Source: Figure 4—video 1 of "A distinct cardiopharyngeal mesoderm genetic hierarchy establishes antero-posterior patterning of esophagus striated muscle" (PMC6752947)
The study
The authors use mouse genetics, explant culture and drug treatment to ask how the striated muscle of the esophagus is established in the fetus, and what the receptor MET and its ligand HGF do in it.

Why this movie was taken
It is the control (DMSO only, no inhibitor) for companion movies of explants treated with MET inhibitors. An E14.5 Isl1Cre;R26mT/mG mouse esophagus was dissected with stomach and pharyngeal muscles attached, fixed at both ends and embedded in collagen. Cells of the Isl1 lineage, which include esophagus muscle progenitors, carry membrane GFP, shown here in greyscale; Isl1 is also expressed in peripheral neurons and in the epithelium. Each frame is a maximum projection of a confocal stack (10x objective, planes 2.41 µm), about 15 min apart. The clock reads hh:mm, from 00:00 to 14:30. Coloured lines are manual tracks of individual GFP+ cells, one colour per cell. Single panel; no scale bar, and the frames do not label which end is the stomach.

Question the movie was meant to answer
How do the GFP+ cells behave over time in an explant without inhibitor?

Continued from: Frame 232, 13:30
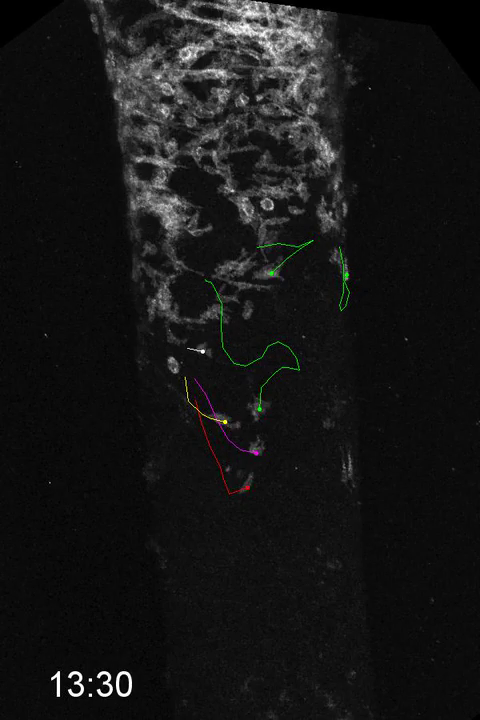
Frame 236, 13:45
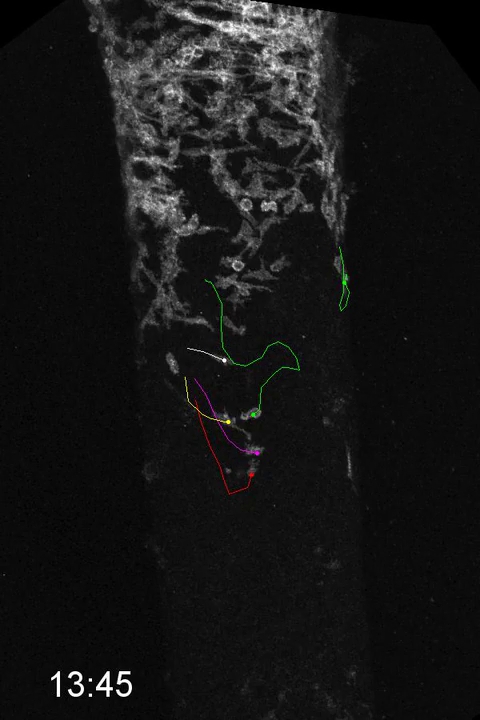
The progenitor pool is proliferating while it spreads: one cell behind the front is now caught dividing, the first cleavage resolved in this movie. The ring-shaped cell near the central chain at 13:30 is, in the same place at 13:45, a bright dumbbell pinched at its middle, as expected for cytokinesis. Its two halves lie side by side around the wall, so this division does not itself push a daughter outward. The oval neighbor has meanwhile become a round ring, and another ring replaces irregular cells near the stationary former leader; both may be entering mitosis, but rounding alone remains ambiguous. The round cell at the leading flank's tip, for example, simply elongates again.

The front gains no ground. The farthest progenitor turns back toward its two companions, which barely move, while the former central leader shortens and closes on the rear one. The trio is thus re-clustering, perhaps through mutual attraction or a shared pause. A tracked follower from the flank runs crosswise and slightly outward, bringing reinforcement.

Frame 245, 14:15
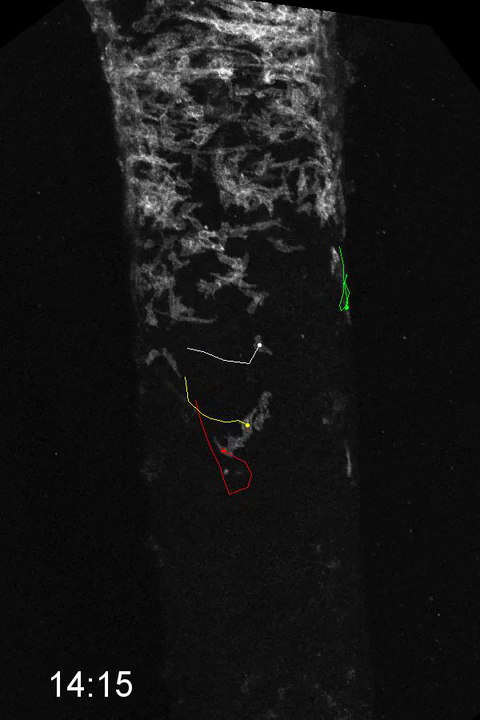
The leading progenitors gather into a connected cluster, and the front slips back toward the crowd instead of colonizing further. The farthest cell keeps turning back and by 14:15 has crossed toward its original flank, giving up about a tenth of the esophagus's width in length. The trio's rear cell meets the former central leader at 14:00. By 14:15 an oblique, nearly continuous chain occupies the area and two tracks have ended, so individual cells can no longer be separated. This supports re-clustering, perhaps through adhesion or mutual attraction, though overlap in projection could mimic contact. The follower from the flank also turns back, while the slender cell opposite moves outward again, only to about its old limit.

The dividing cell's dumbbell is gone by 14:00, replaced by spread cells, so its daughters probably re-adhered within 15 minutes, although they cannot be followed. A second division is likely: the ring near the stationary former leader at 13:45 is, in the same place at 14:00, two touching round lobes, which spread by 14:15, though no pinched stage was caught. Other ring-shaped cells in the crowd at 14:00 are mostly lost by 14:15 without resolved cleavage. Near the former leader, the crosswise cells become a branched chain angled outward.

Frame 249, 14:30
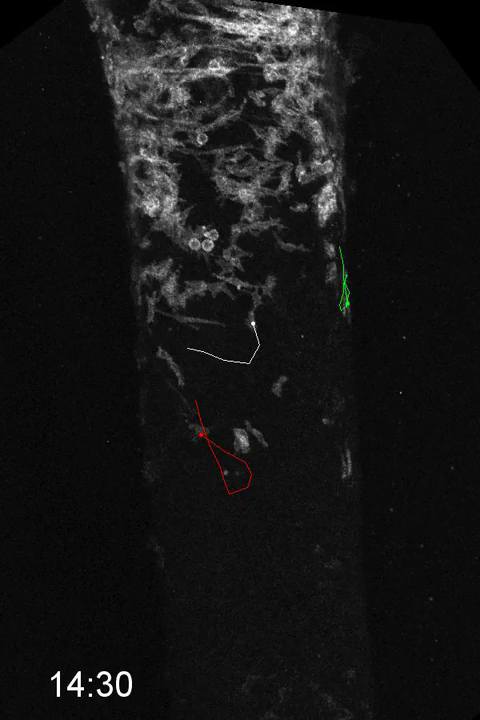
The leading progenitors come apart again, so their chain was a brief encounter and not a stable cluster, weakening my re-clustering reading. By 14:30 four separate profiles occupy the area, matching the trio plus the former central leader in number. The trio's front cell continues back toward its original flank, leaving a bright, compact cell and a slender neighbor about level with or just beyond it. Contact may have redirected them, as after earlier encounters, but the front gains nothing. The flank follower also keeps retreating and reaches the branched chain where the stationary former leader had been.

Behind the front, three ring-shaped cells now touch where irregular cells lay at 14:15. The adjacent, equal-sized pair could be new sisters, but several neighbors rounding together would look the same.

The movie ends with progenitors still motile and well beyond their initial front. Colonization here is a net outward drift of cells that run, reverse and occasionally divide; whether MET drives it requires the inhibitor movies.

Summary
Isl1-lineage cells, probably muscle progenitors, colonize the esophagus as loosely associated, individually migrating cells that drift outward on balance. At 00:00 they crowd one end, many rounded, with a ragged front. By 02:00 most at the front have elongated or branched, and from 04:45 one runs lengthwise into empty wall. Between 07:45 and 08:45 they travel mostly around the wall and the central front stalls. After 09:45 axial runs resume and leadership changes hands; at 11:15 the new leader runs beside a nerve-like fiber present since the start. Cells in the stream behind the leading flank round up at 12:00 and mostly spread again by 12:30. Three then run outward until 13:00, turn crosswise at 13:30, and slip back by 14:30. One cleavage is resolved, at 13:45, and a second is likely by 14:00. The foremost cells end more than one esophagus width beyond their start, and the crowd's edge also advances and fills, through arrival, division or both. Contact, crowding and local tracks may bias movement outward, but none was tested. HGF–MET signaling is left intact here, and its contribution is not shown by this movie.

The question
Without inhibitor, GFP+ cells stay motile throughout, extend and withdraw processes, and invade empty wall by runs, pauses and reversals. The movie answers this clearly for motility: compare the front at 00:00, 08:45 and 14:30, the winding tracks at 11:45, the outward trio at 13:00, and the looping track at 14:30. Outward gain is real: the wall itself shifts by at most about 0.15 of a width.

It answers only partly in other respects. Direction toward the stomach is inferred from the known proximal-to-distal spread of these progenitors (PMC4976477), GFP does not prove muscle identity, few cells are tracked, and projection hides depth. Division is rarely caught and its rate is unknown. Any role for MET needs the inhibitor movies. In the two companions, cells still move, but the edge of the dense crowd gains only about 0.2 of a width in 14 hours, against about 0.9 here. One explant each, with different starting densities, makes this suggestive only.

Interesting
1. Progenitors in the crowd align around the wall from about 01:30 onward, while those near the front do so only weakly and gain ground in brief axial runs (10:00, 12:45). Circular muscle matrix may steer them; it is a proposed cue for enteric neural crest cells elsewhere in the gut (PMC8222382). The crowd's alignment is well supported; its cause is a guess, and muscle orientation must be checked at this stage. Nerves may offer axial paths: a leader ran beside a fiber at 11:15, but the trio went beyond it. Test: image with smooth-muscle, matrix and nerve labels, then disrupt each.

2. Neighboring cells in the leading-flank stream round up together at 12:00 and mostly recover by 12:30. A local rise in contractility or loss of adhesion could do this; moderately sure, since that frame is also softer in focus and the wider crowd shows no clear burst of rounding. Test: faster imaging with a myosin or calcium reporter and a cell-cycle marker, to separate it from mitosis.

3. One former leader stays stretched crosswise and nearly still beside open space from about 10:00 to 13:30, while neighbors pass it. It may be leaving the migratory state, perhaps to differentiate, or be anchored. The stillness is fairly certain, although its track ends at 11:45 and identity afterward rests on place and shape; the reason is speculative. Test: live Myf5 or Myogenin reporters, or fix afterward and stain the same cell.

